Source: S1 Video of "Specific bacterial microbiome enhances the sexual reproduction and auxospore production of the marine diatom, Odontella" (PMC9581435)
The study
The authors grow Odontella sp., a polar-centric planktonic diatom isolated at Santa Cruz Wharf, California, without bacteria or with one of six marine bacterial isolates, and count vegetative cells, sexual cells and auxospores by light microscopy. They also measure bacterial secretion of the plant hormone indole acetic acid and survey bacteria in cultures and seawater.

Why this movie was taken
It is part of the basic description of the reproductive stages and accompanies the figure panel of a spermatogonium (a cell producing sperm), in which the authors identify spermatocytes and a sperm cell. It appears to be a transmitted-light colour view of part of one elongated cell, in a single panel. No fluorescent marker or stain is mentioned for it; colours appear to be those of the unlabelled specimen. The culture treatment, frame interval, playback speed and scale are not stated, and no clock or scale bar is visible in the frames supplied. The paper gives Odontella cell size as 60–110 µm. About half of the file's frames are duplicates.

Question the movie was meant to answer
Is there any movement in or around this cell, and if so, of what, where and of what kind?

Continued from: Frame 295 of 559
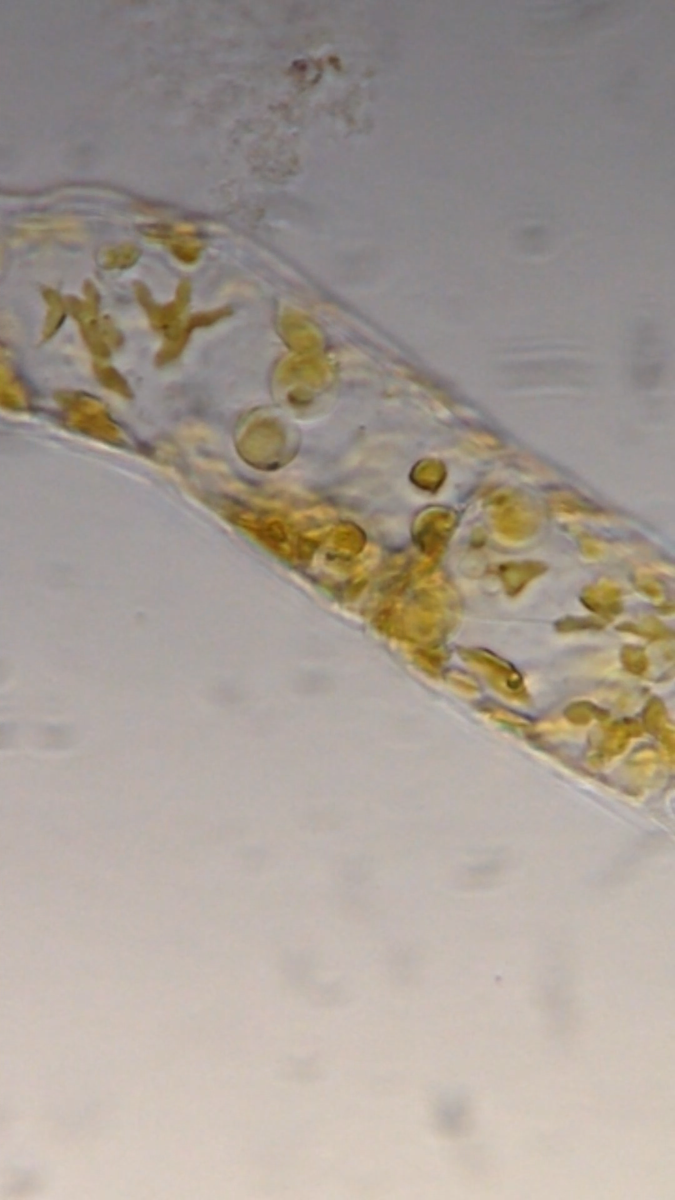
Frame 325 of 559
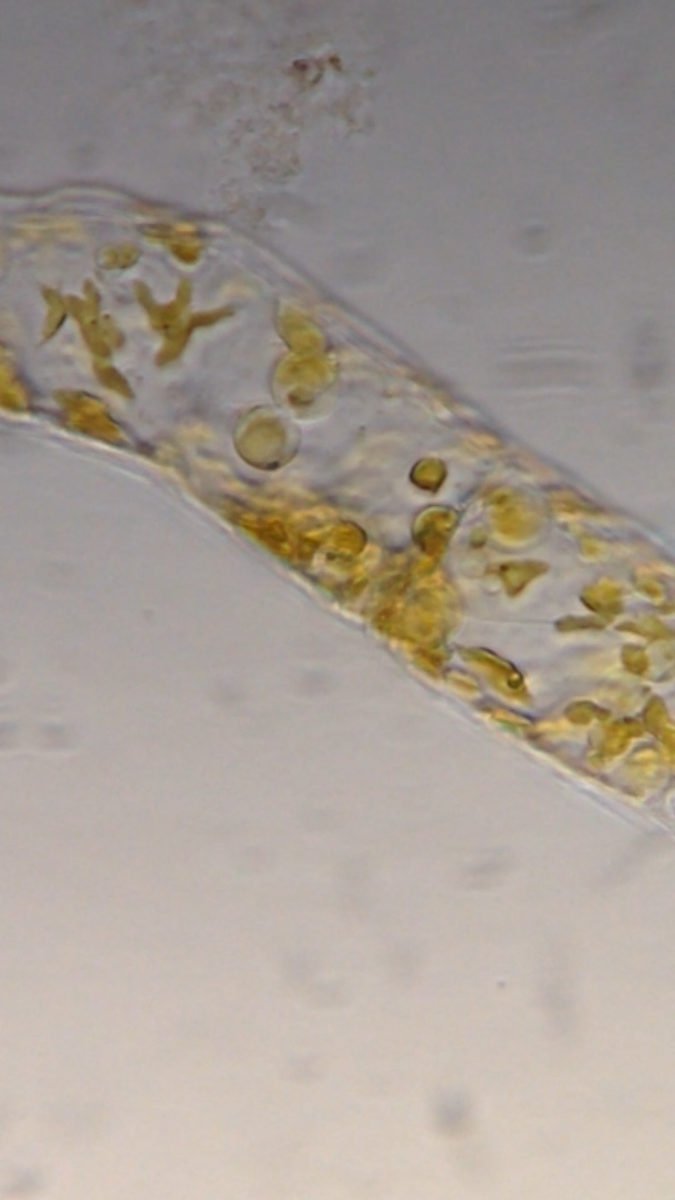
The fine line across the clear space moves for the first time. It stays straight and joined to the crowded plastids and the rod-shaped plastid, but its middle shifts sideways, by about 4% of the clear-rimmed body's diameter, toward the spindle-shaped plastid. The rod barely moves. A slack cytoplasmic strand held at its ends would yield like this to gentle flow or thermal motion. A flagellum should beat much faster, although an inactive one could be pushed in the same way.

The clear-rimmed body also creeps farther from the crowded plastids and its content turns a few more degrees toward the paired bodies. Its granule begins a slight slide along the lower rim toward the small dense round body, so body, content and granule do not move as one rigid piece. The speck in the clear interior stays put, and there is no streaming or sperm release.

In the medium, the speck nearer the wall creeps toward the cell while the distant one edges away. These opposed, changing shifts further favour Brownian motion over swimming or a shared current.

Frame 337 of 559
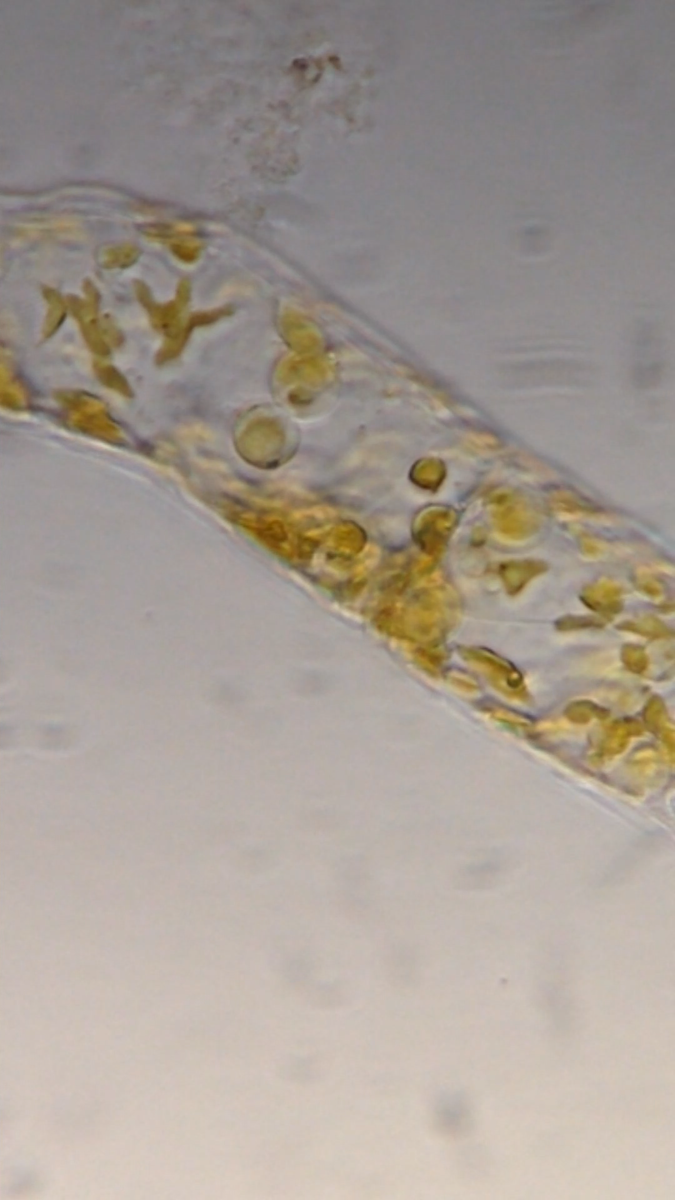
The clear-rimmed body keeps creeping away from the crowded plastids, and its granule keeps sliding slowly along the lower rim toward the side of the small dense round body. The slide is gradual, with no hold and sudden slip, and amounts to about 1% of the body's diameter in this interval. It runs against the slow turn of the content, so the granule appears to be attached to the envelope or lying under it, and not fixed to the pigmented content. Nothing rocks or sweeps rhythmically, so a beating flagellum is not supported, though a weak one cannot be excluded.

The fine line stays in its displaced position, still straight. The speck in the clear interior and the plastids do not move, so streaming and sperm release remain undetected. In the medium, both specks shift only slightly, with no swimming.

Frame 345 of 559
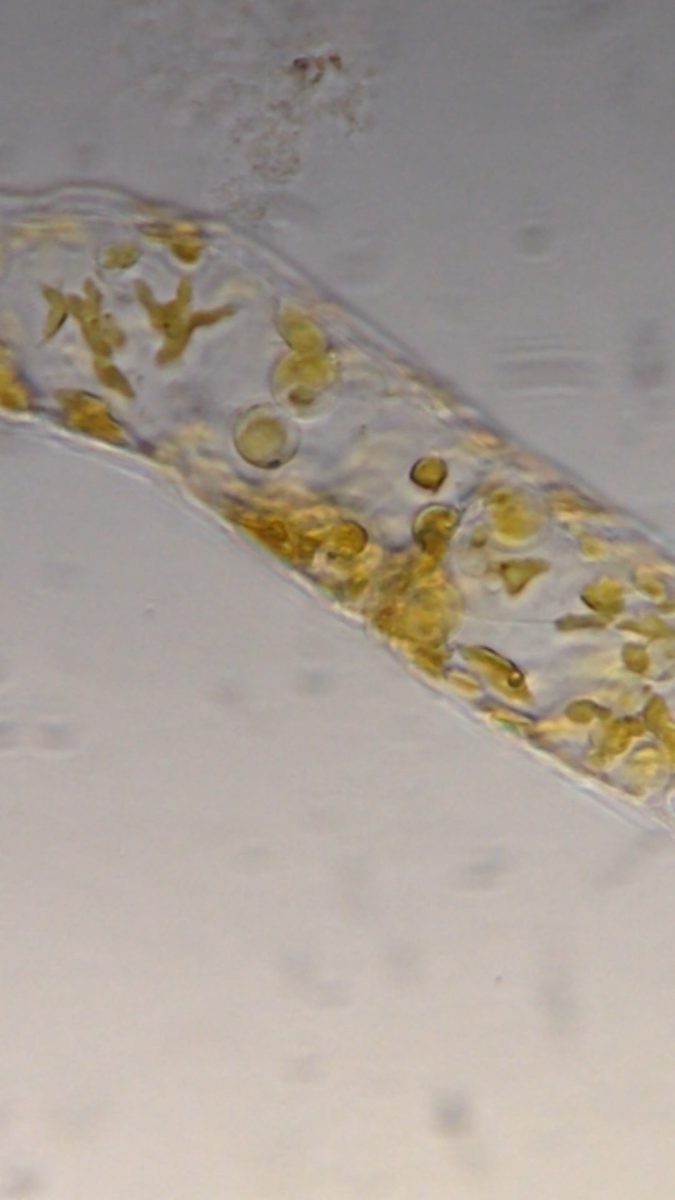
The slow movements of the clear-rimmed body continue over this short interval. Its granule slides a trace farther along the lower rim toward the small dense round body, by about 1% of the body's diameter, and the body itself edges on away from the crowded plastids. The content does not turn measurably. Smooth, slow sliding without jitter fits a granule held against a surface and shifted with it better than a free particle in fluid.

The pointed, small dense round body and the plastids keep their places, and the fine line stays straight in its displaced position, so there is still no streaming or sperm release.

In the medium, the distant speck creeps mainly along the wall while the one near the wall moves minutely. These small, unlike displacements again suit independent Brownian motion, and neither speck makes a swimming run.

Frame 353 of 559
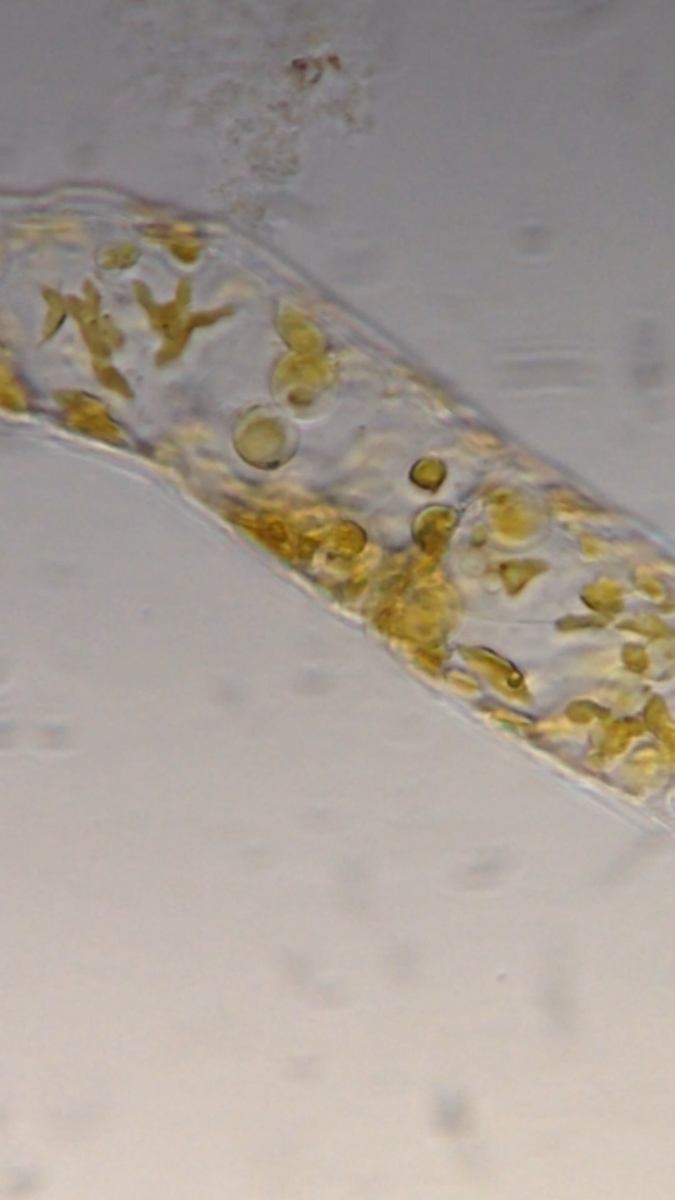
The cell does almost nothing new over this short interval. The granule has stopped sliding and rests on the lower rim of the clear-rimmed body, and the body itself has nearly stopped creeping. The pause counts against continuous flagellar beating, though a resting flagellum would look the same; it is also expected if weak flow or thermal motion drives the shifts.

The speck in the clear interior stays at its place between that body and the small dense round body, so it is not being carried along. The plastids also hold still. The fine line remains straight and slightly displaced, with no streaming or sperm release.

In the medium, the speck near the wall edges back away from the cell, reversing its last tiny step, while the distant one shifts a little toward it. This again fits Brownian motion, with no swimming.

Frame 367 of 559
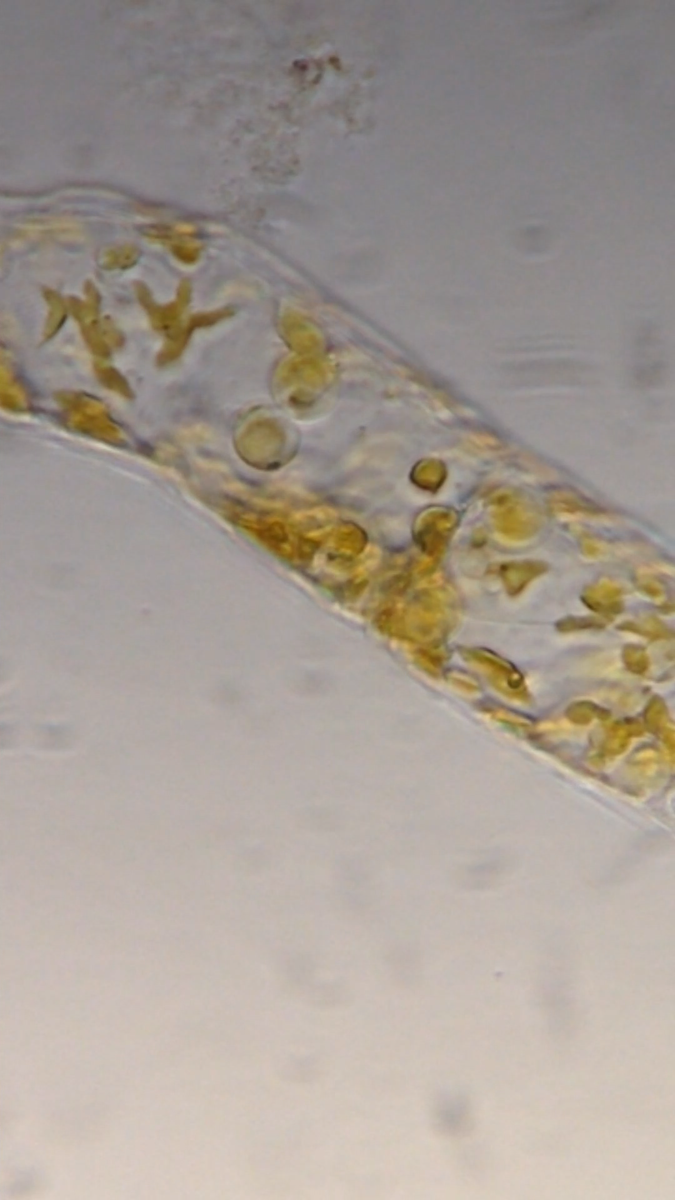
The cell shows no new movement, even among its smaller contents beside the crowded plastids. The pointed dense round body does not turn, and the tiny clear vesicles next to the triangular plastid and the round, refractile droplet at the end of the spindle-shaped plastid (possibly lipid) keep their places. Bodies this small would be expected to jiggle if loose in watery sap, so they are probably held by cytoplasm, by membranes or against a surface. That restraint would suit living cytoplasm or a set, inactive cell equally well. The fine line stays straight, again without beating.

The clear-rimmed body pauses, and its granule rests where its slide ended. The speck in the clear interior stays put, so streaming and sperm release remain undetected.

In the medium, the distant speck creeps along the wall, while the one near the wall, faint but still present, hardly moves. Such small shifts fit Brownian motion or slight drift, not swimming.

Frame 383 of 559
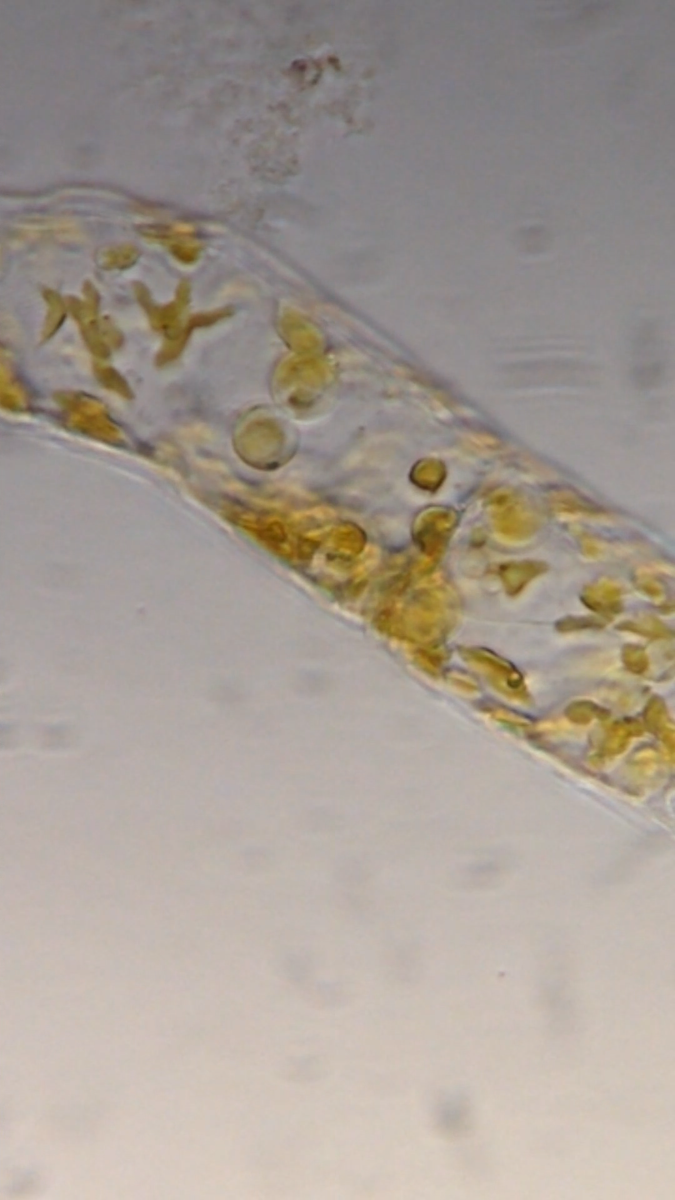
The cell again shows no organised movement. The pointed dense body does not turn, the triangular plastid and its neighbouring vesicles stay together, and the refractile droplet remains at the end of the spindle-shaped plastid. The fine line stays straight between the crowded plastids and the rod-shaped plastid, in the displaced position it has taken up. Its persistence still favours a cytoplasmic strand, but its willingness to shift suggests that it is not under much tension.

The clear-rimmed body does not travel, yet its content turns a few degrees farther, bringing the clear gap round toward the paired bodies. The granule begins to slide back along the lower rim, away from the small dense round body. It moves with the turn this time, so the two may be loosely coupled. The speck in the clear interior stays put, so neither streaming nor sperm release is detected.

In the medium, both specks creep a very short way, consistent with Brownian motion or slight drift.

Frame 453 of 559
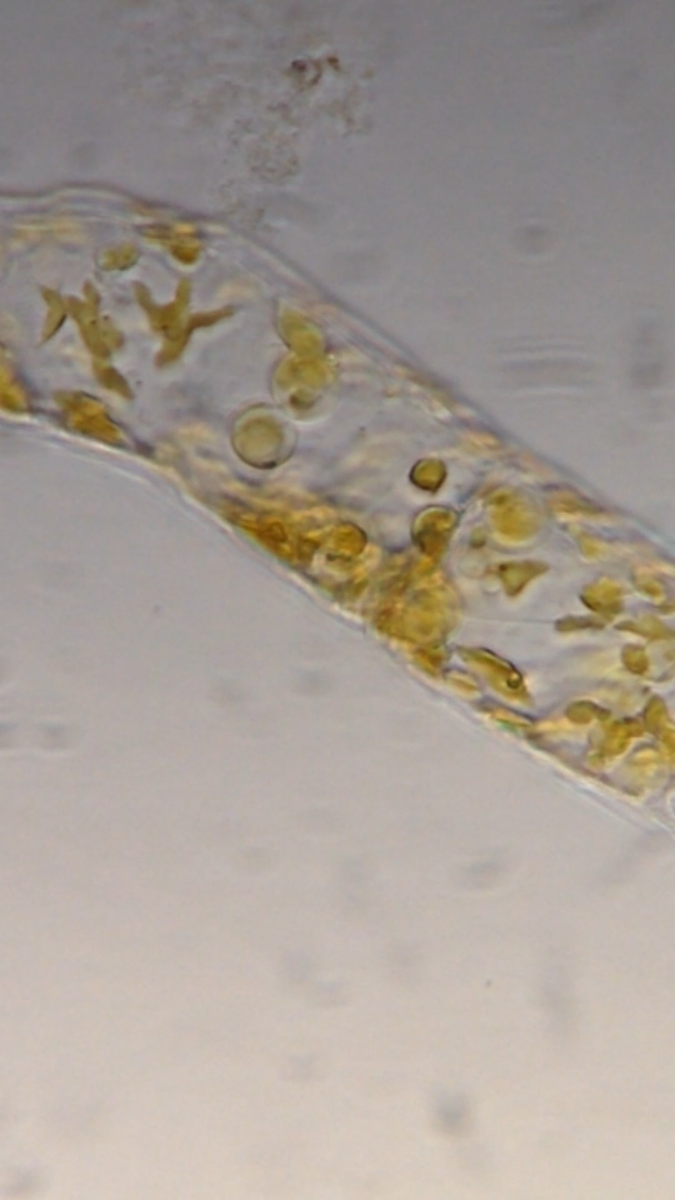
Over this longer interval the clear-rimmed body makes its clearest move so far. It creeps about 3% of its diameter farther from the crowded plastids, and its content turns by at least five degrees in the same direction as before, so that the clear gap faces more toward the paired bodies. The granule slides back along the lower rim with the turn, by about 2% of the diameter. Slow creep with slow turning suits a rounded body loose in fluid, carried by gentle flow or Brownian motion. It also suits a body rolling against its neighbours, but it is far from the rapid rocking that active beating would give.

The fine line swings back close to its original position and stays straight, as a slack strand fixed at its ends would. The plastids and the speck in the clear interior stay put, so streaming and sperm release remain undetected.

In the medium, the speck near the wall creeps gradually toward the cell, while the distant one creeps away from it. A single uniform current cannot explain both; independent Brownian motion can. Neither makes the fast, directed run of a swimming sperm or bacterium.

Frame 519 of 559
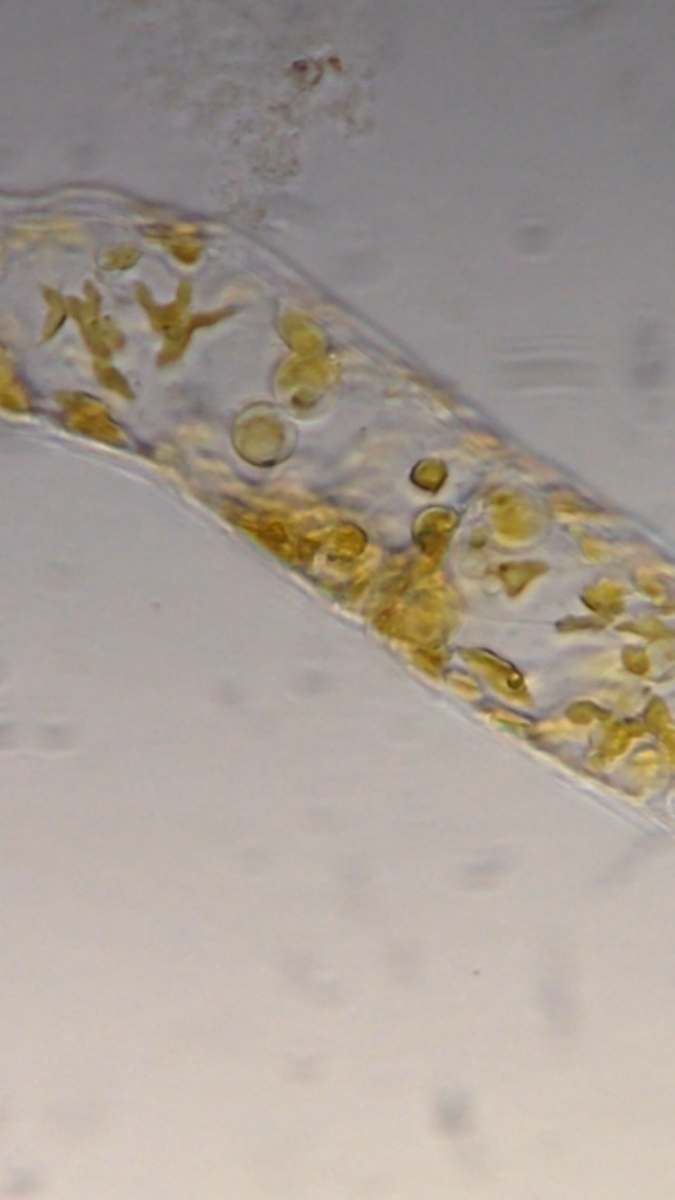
The clear-rimmed body creeps on, by about 2% of its diameter, and then stops late in the interval; it has now moved about a tenth of its diameter since the start. Its content turns a few degrees more toward the paired bodies, and the granule slides farther along the lower rim in the same sense, away from the small dense round body. Content and granule now move together, which makes turning of the whole body the simpler reading here. The plastids around it do not follow, so it is looser than they are.

The pigment crescent in the lower paired body moves partway back from its earlier shift. The fine line, the speck in the clear interior and the plastids stay put, so there is still no streaming, visible beating or sperm release.

In the medium, the speck near the wall steps away from the cell early and then works its way back, while the distant one creeps a longer way parallel to the wall. Their different timing argues against one steady current and still fits independent Brownian motion. Neither shows the sustained run expected of swimming; whether they are bacteria or debris remains unresolved.

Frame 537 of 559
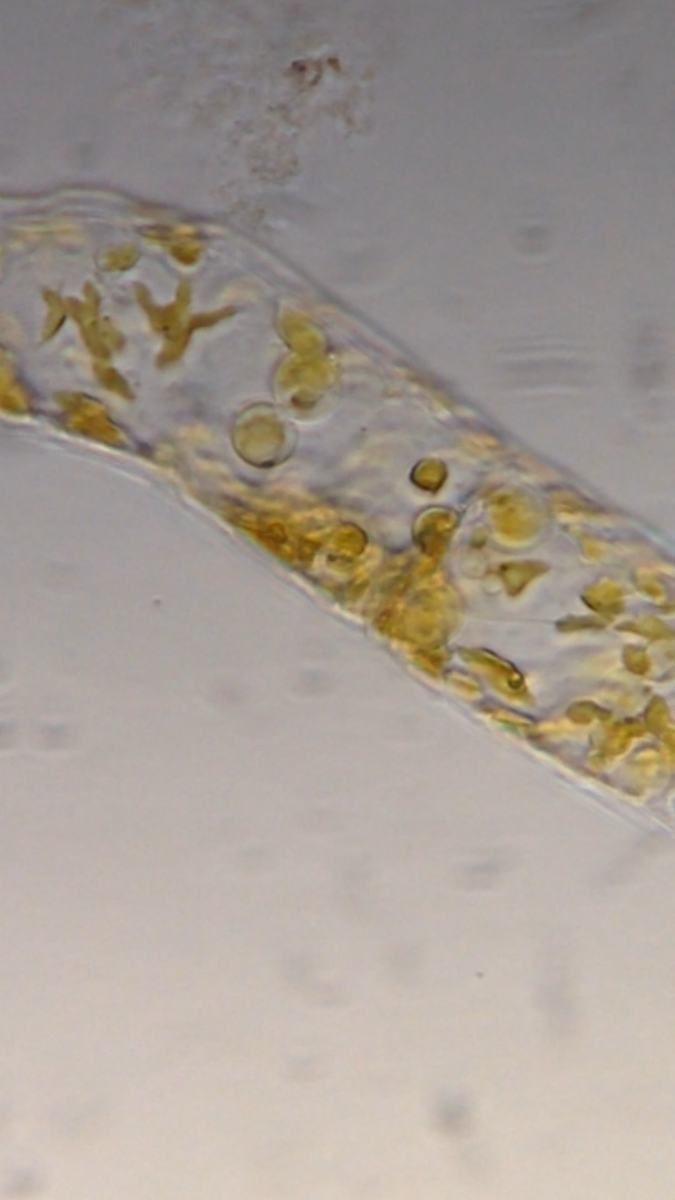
The clear-rimmed body has stopped creeping, but its granule still slides along the lower rim, by about 1% of the body's diameter, in the direction it has taken since leaving its earlier resting place. It does not come back within this interval. The content turns too little to be sure of. A granule that keeps sliding slowly in one direction looks less like Brownian jostling in a fluid space and more like one carried with a slowly turning surface, or drawn by weak flow.

The branched plastids, the speck in the clear interior and the fine line hold their places, so streaming, beating and sperm release remain undetected.

In the medium, the distant speck reverses and edges a short way back along the wall, while the one near the wall edges toward the cell. The reversal weakens any case for steady drift, and neither speck swims.

